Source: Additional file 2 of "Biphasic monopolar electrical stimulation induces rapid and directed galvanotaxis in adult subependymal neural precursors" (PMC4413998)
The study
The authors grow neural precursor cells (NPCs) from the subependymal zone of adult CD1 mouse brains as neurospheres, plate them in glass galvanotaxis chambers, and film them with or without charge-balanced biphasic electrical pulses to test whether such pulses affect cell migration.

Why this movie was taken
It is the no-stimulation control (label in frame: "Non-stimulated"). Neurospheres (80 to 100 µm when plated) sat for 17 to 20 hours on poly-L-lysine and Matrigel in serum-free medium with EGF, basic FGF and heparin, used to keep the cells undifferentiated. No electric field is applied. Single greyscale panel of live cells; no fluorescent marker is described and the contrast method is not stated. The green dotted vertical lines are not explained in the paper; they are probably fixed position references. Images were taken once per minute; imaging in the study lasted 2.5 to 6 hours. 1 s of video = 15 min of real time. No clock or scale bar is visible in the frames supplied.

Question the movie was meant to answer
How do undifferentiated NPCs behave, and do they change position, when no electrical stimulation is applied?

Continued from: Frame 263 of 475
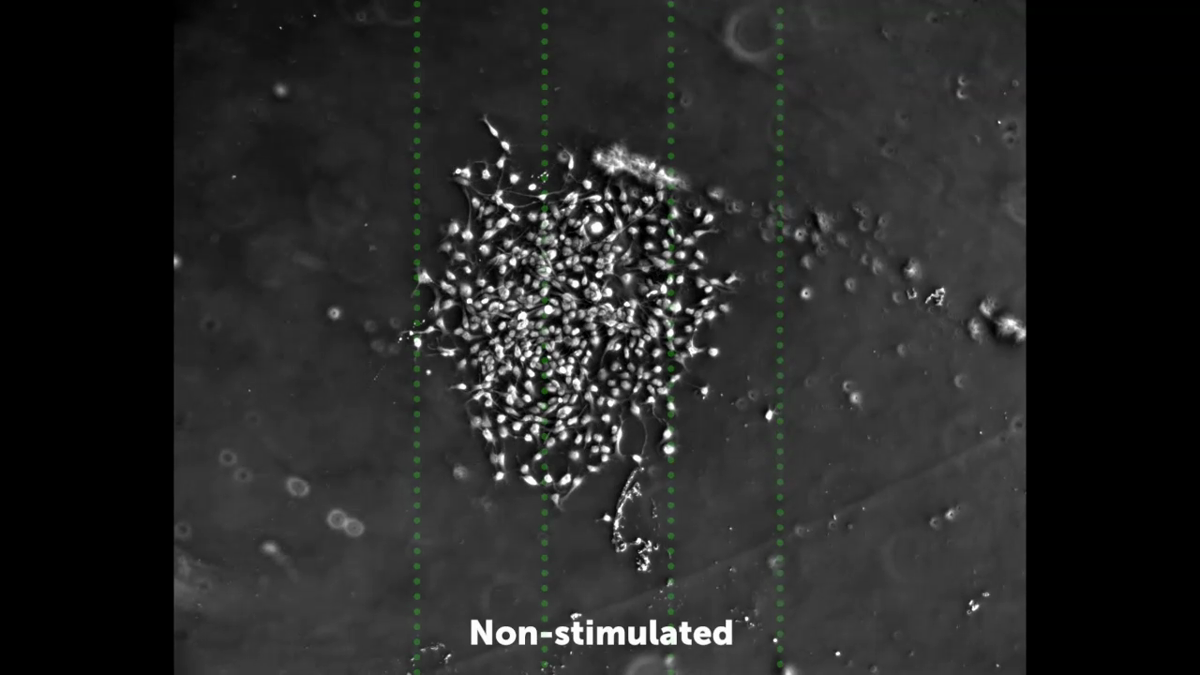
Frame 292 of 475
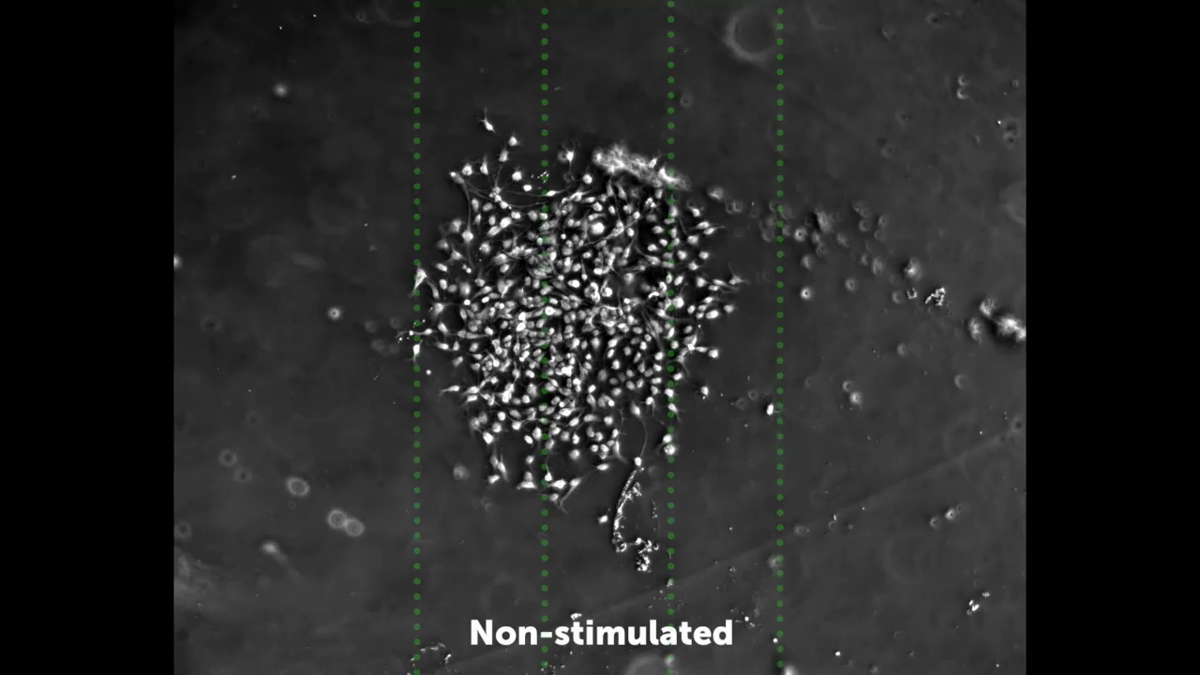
The precursors keep re-polarising individually, and breaking contact has not stopped the outer cell's outward travel. Over roughly 15 minutes, the outermost cell shortened but still moved outward by most of a body length, keeping a fine process ahead of it. Its former partner shifted sideways along the rim, and the strand between them is no longer clear, so the two cells now follow separate courses.

The isolated cell crept over half a body length farther along its established line, and the small cell below the colony has also kept moving away from it, so persistence does not need a neighbour in contact. At the upper left rim, one cell now has several long processes radiating toward others, suggesting probing in many directions rather than one front. Cells along the lower rim became more tapered and spread, with one on the lower left extending outward.

The large rounded cell in the upper colony looks slightly less prominent but remains a single body in the same place. The colony itself stays in place.

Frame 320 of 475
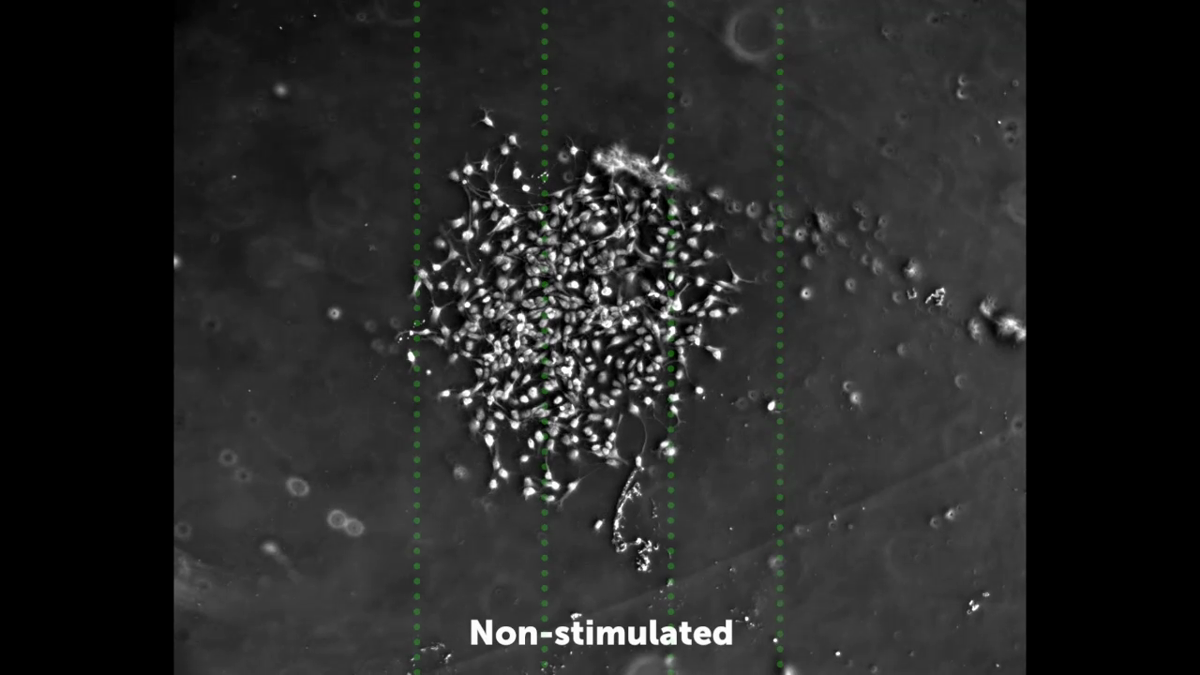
The precursors are still dispersing by short, individual steps while neighbours rearrange, and together these steps are slowly spreading the rim on all sides. Over about 14 minutes, a cell near the upper rim moved outward by about half a body length, and a small process-bearing cell came into view at the outer edge of the debris there. It probably crawled past or from beneath it. At the lower left flank another cell slid along the rim, while a lower right cell edged back toward the colony. The outermost upper cell advanced about half a body length. The isolated cell moved a little less and has begun to push a fine process out to the side, away from the colony, so it is slowing along its old line while trying a new one. The small cell below the colony moved most of a body length and is now the steadier traveller.

At the lower rim, the gap beside the debris now has a clear oval outline, bordered by long, curved processes. Cells on its edge are probably stretching while holding distant attachments. The left-flank gap is instead being filled by neighbours, so openings are transient.

The large round cell in the upper colony has become dimmer and broader without resolvable daughters, perhaps by respreading, though a height or focus change would look similar.

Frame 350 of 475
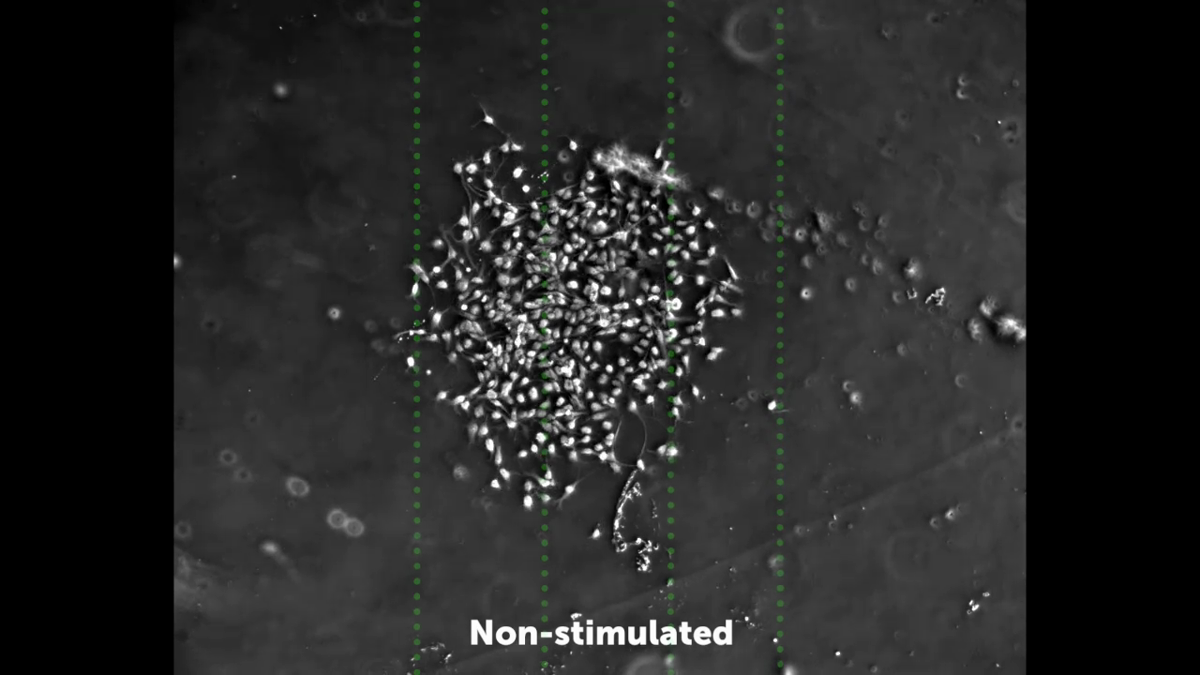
The precursors now show retraction as plainly as advance, which is how their short steps fail to add up to a heading. Over about 15 minutes, a right-flank cell lost the long process it had pointed away from the colony and drew out along the rim instead. Its outer adhesions probably failed to hold while protrusion was favoured elsewhere. The former partner in the leading pair moved back to lie beside a colony neighbour, whereas the outermost cell kept its place and extended its outward process. At the lower tip, one cell edged outward, and the small cell beside the debris crept farther from the colony.

Beside the open space on the right flank, a bright cell withdrew a process and became compact and round as the space cleared. It may be losing grip or entering mitosis, but no daughters are resolved.

The lower oval gap persists between curved processes, so that stretched arrangement is fairly stable. The colony still shows no clear drift.

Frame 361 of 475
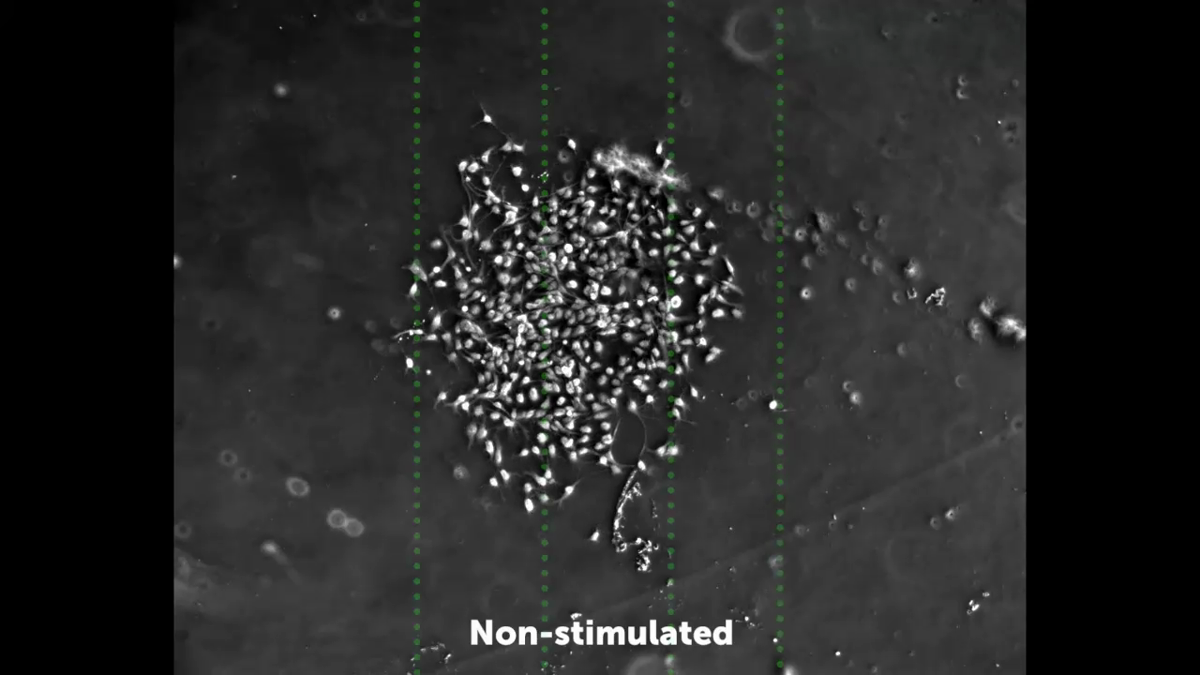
The precursors mostly held their positions over these five or six minutes, as expected when each step takes longer than that. Their small movements remain individual. The cell beside the upper debris crept outward a fraction of a body length, and the small cell by the lower debris also edged away from the colony. At the upper left rim, a cell shifted slightly toward its neighbours.

The isolated cell, once a steady traveller, is now rounder and has barely moved, but it still holds a fine process out to one side, pointing away from the colony. It has therefore stopped along its old line without losing all polarity, and is probably testing a new direction.

The round cell on the right flank stays in place and round with no daughters, so mitosis is still unproven. The lower oval gap also persists, and the colony as a whole shows no drift.

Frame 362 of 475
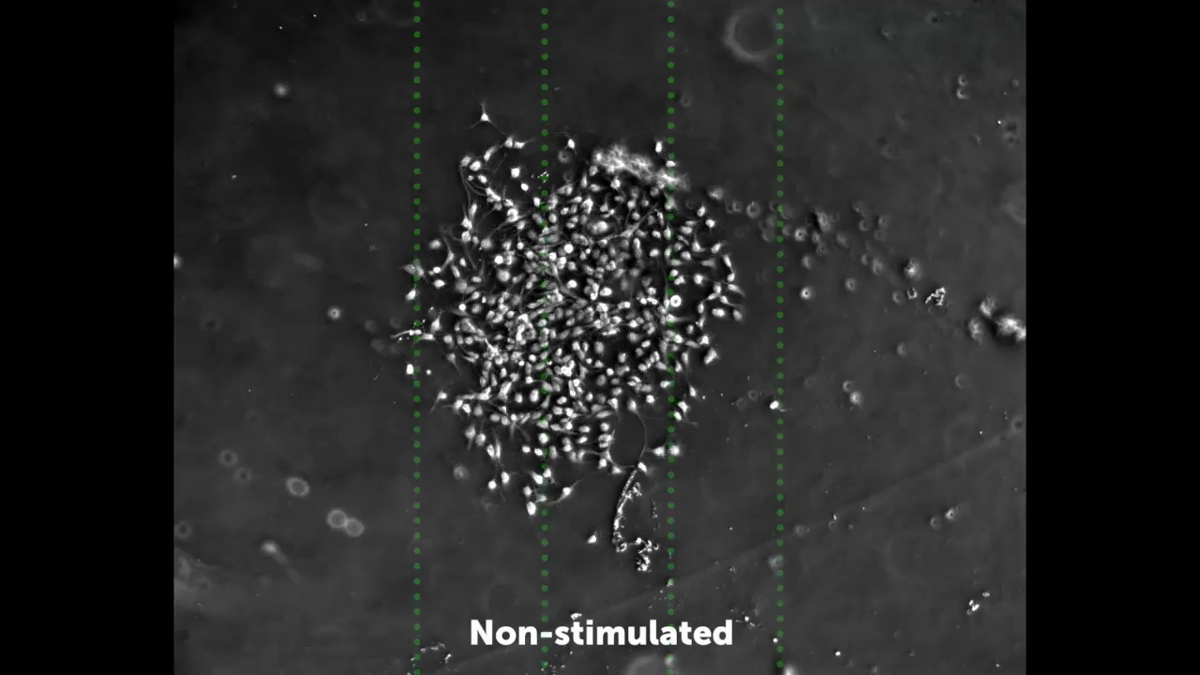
The precursors shuffled individually again, within a colony that stayed put. At the left flank, a small outlying cell slid along the rim by up to half a body length and drew its tapered process into a compact body, probably as its adhesions released. The small cell by the lower debris edged slightly farther from the colony, a right-flank cell shifted slightly inward, and many interior cells changed shape or slipped past neighbours.

Frames this close together should be a minute or less apart, yet such steps earlier took several minutes, while the debris did not move. A gap in the recording is therefore likelier than every cell speeding up at once, so I would not read a motility rate from this pair.

The round right-flank cell kept its place and shape with no daughters, so mitosis remains unproven. The isolated cell is still pausing, and the lower oval gap persists. The movements share no direction, which still fits unguided motility.

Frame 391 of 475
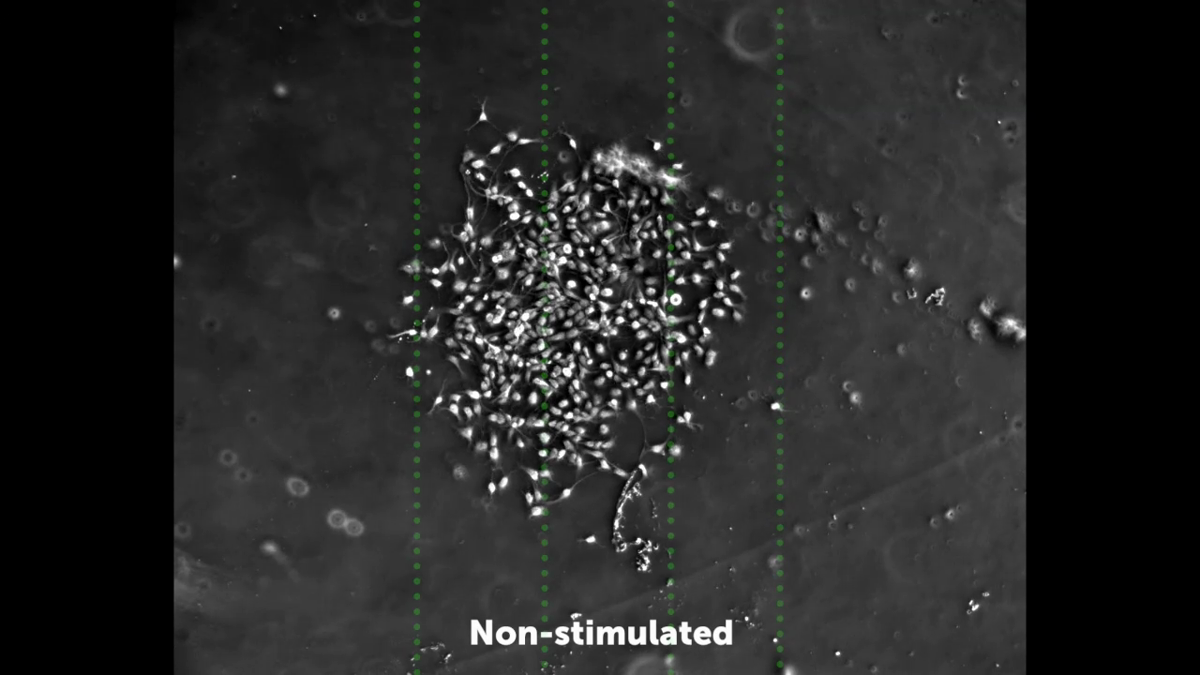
The precursors are back to slow, continuous rearrangement, with steps building gradually over about 15 minutes, which supports my suspicion that the previous jump was a recording gap.

The clearest change is at the lower oval gap. The cells on its left edge drew away toward their neighbours, so that border broke up and the space opened inward, while the long curved process on the other side stayed in place. Their adhesions to one another probably loosened as each cell pulled toward other attachments. The arrangement I called fairly stable was therefore temporary.

The isolated cell has kept and lengthened its sideways process but has hardly moved, so it is probably re-orienting away from the colony after its pause. The small cell by the lower debris also drew out a process away from the debris with little travel, and a branched cell on the lower right rim edged outward.

The right-flank cell is still round, now sharply ring-like, with no daughters; mitosis or poor attachment both remain possible. The colony still has no shared drift.

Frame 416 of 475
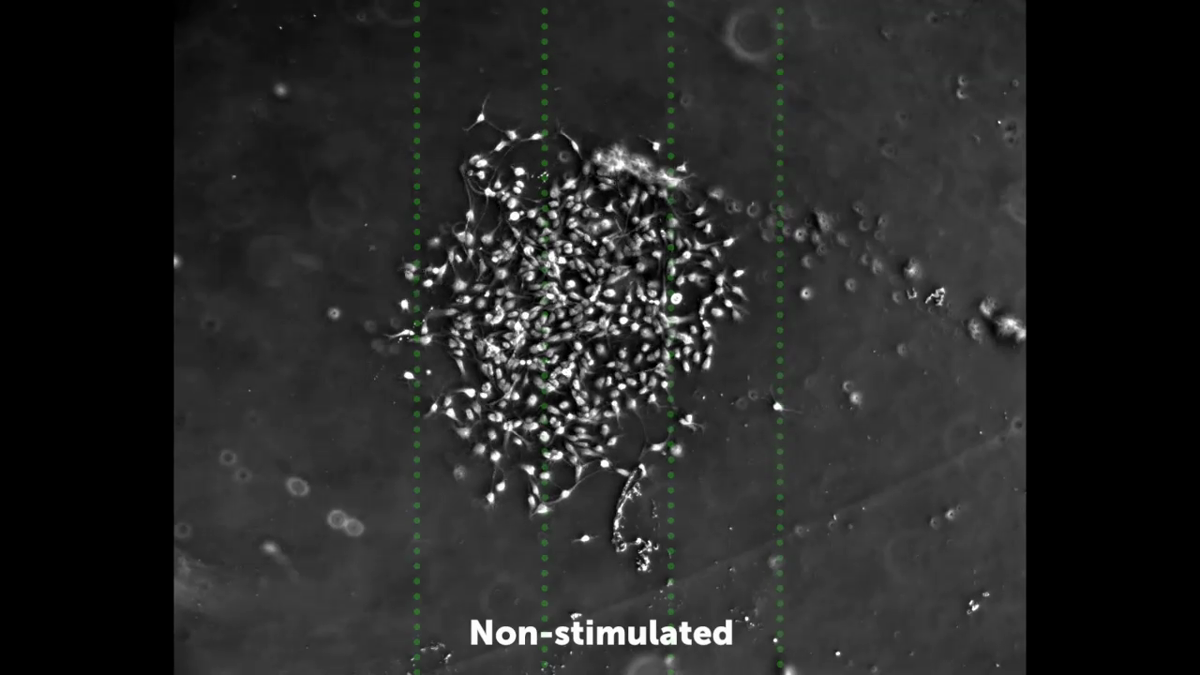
The precursors keep re-polarising at the rim, probing on several sides while travelling little. Over about 12 minutes, the outermost upper cell gathered its forked outward protrusion into one longer process and kept its side process toward the left of the rim, yet its body shifted only slightly back toward the colony. With anchors on opposing sides, actomyosin tension probably pulls both ways, giving little net advance. The isolated cell, too, keeps a long fine process pointing away from the colony with hardly any travel.

The small cell by the lower debris did travel, moving over half a body length along the process it had extended away from the debris. On the right flank, a tapered cell edged outward, while on the left a small rim cell slid downward.

Cells have edged slightly back into the lower opening, while its long curved border still holds. The right-flank cell remains round with no daughters. It has now been round for at least half an hour, and for about 40 minutes if the recording gap is counted, which mitosis could still explain, as could poor attachment. The colony shows no shared drift.

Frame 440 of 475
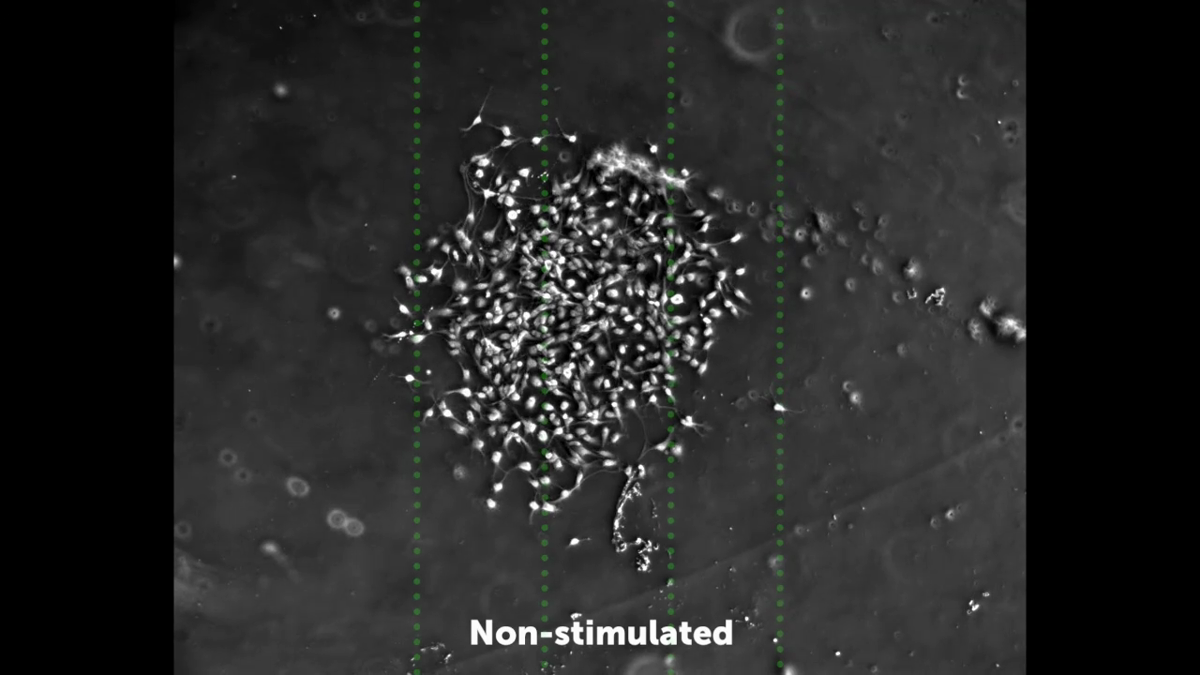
The right-flank cell ends its long rounding: for a few minutes in this interval its smooth surface broke into lobes and blebs, then it closed up again as one body with tapered ends. Blebbing happens when the contractile cortex locally loses its hold on the membrane. It often accompanies the end of mitosis and early respreading, and also cell death. This cell stayed intact and put out short points, so respreading seems likeliest; no daughters are resolved, though a division with overlapping daughters cannot be excluded.

Over the same 12 minutes other precursors took short, process-led steps in different directions. A tapered cell on the upper rim, just beside the debris, drew its body outward to where its thin process had already reached and became compact, probably by actomyosin pulling it toward an anchored tip. Nearby, the outermost cell lengthened its outward process but its body shifted only slightly, sideways, while the neighbour behind it crept closer. Protrusion and travel therefore remain separate steps.

The small cell below the colony moved more than a body length away from the debris, its quickest stretch so far. On the left flank, a small rim cell put out long processes with little displacement. The isolated cell still probes almost in place. The colony stays put, so the motility still looks undirected.

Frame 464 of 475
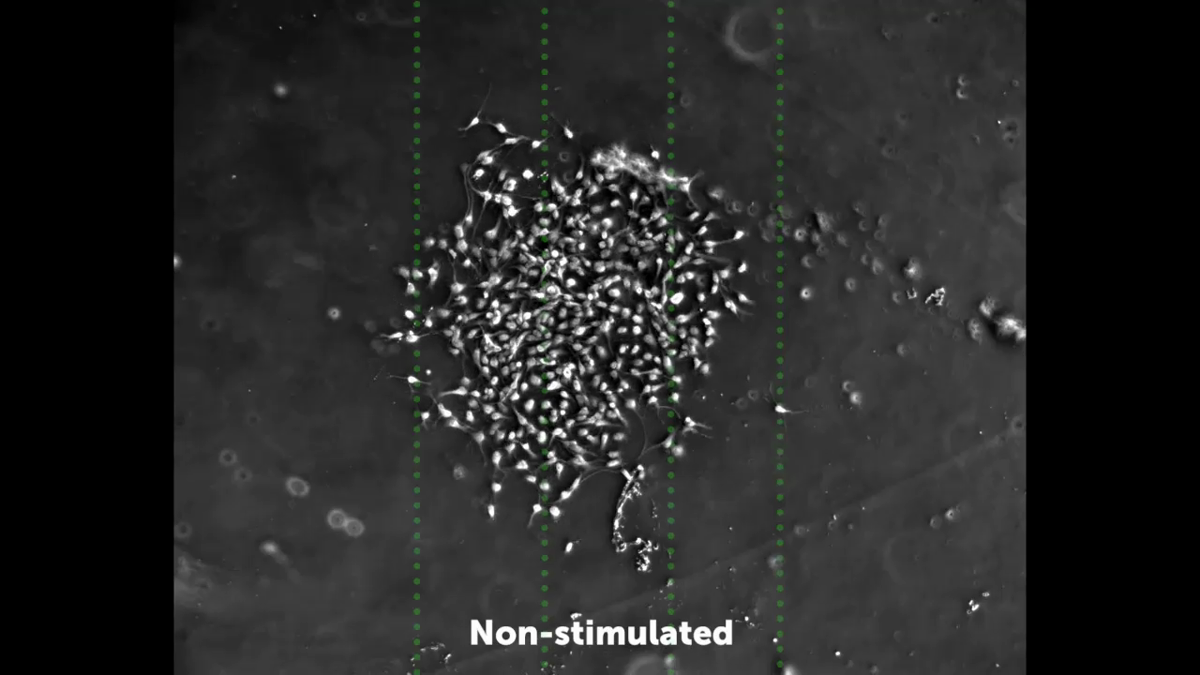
The precursors still travel in short, individual steps, and extending a process does not commit a cell to follow it. Over about 12 minutes, the cell beside the upper debris moved outward again by over half a body length behind a fine leading process, so it resumed the cycle after becoming compact. At the lower left tip, another cell also moved outward. By contrast, the outermost upper cell did not follow its long outward process; it slid slightly sideways along the process that runs with the rim. A left-flank cell edged back toward the colony while keeping its process pointed away, probably because its inward anchorage held better.

The small cell below the colony moved on by most of a body length while drawing in its processes, so it is still travelling away. The isolated cell lengthened a process away from the colony but barely moved.

The bright right-flank cell became oval and stays a single body after its blebbing, which fits partial respreading. The lower opening keeps its curved border. After hours without a field, the cells are clearly motile, but the colony shows no shared drift.

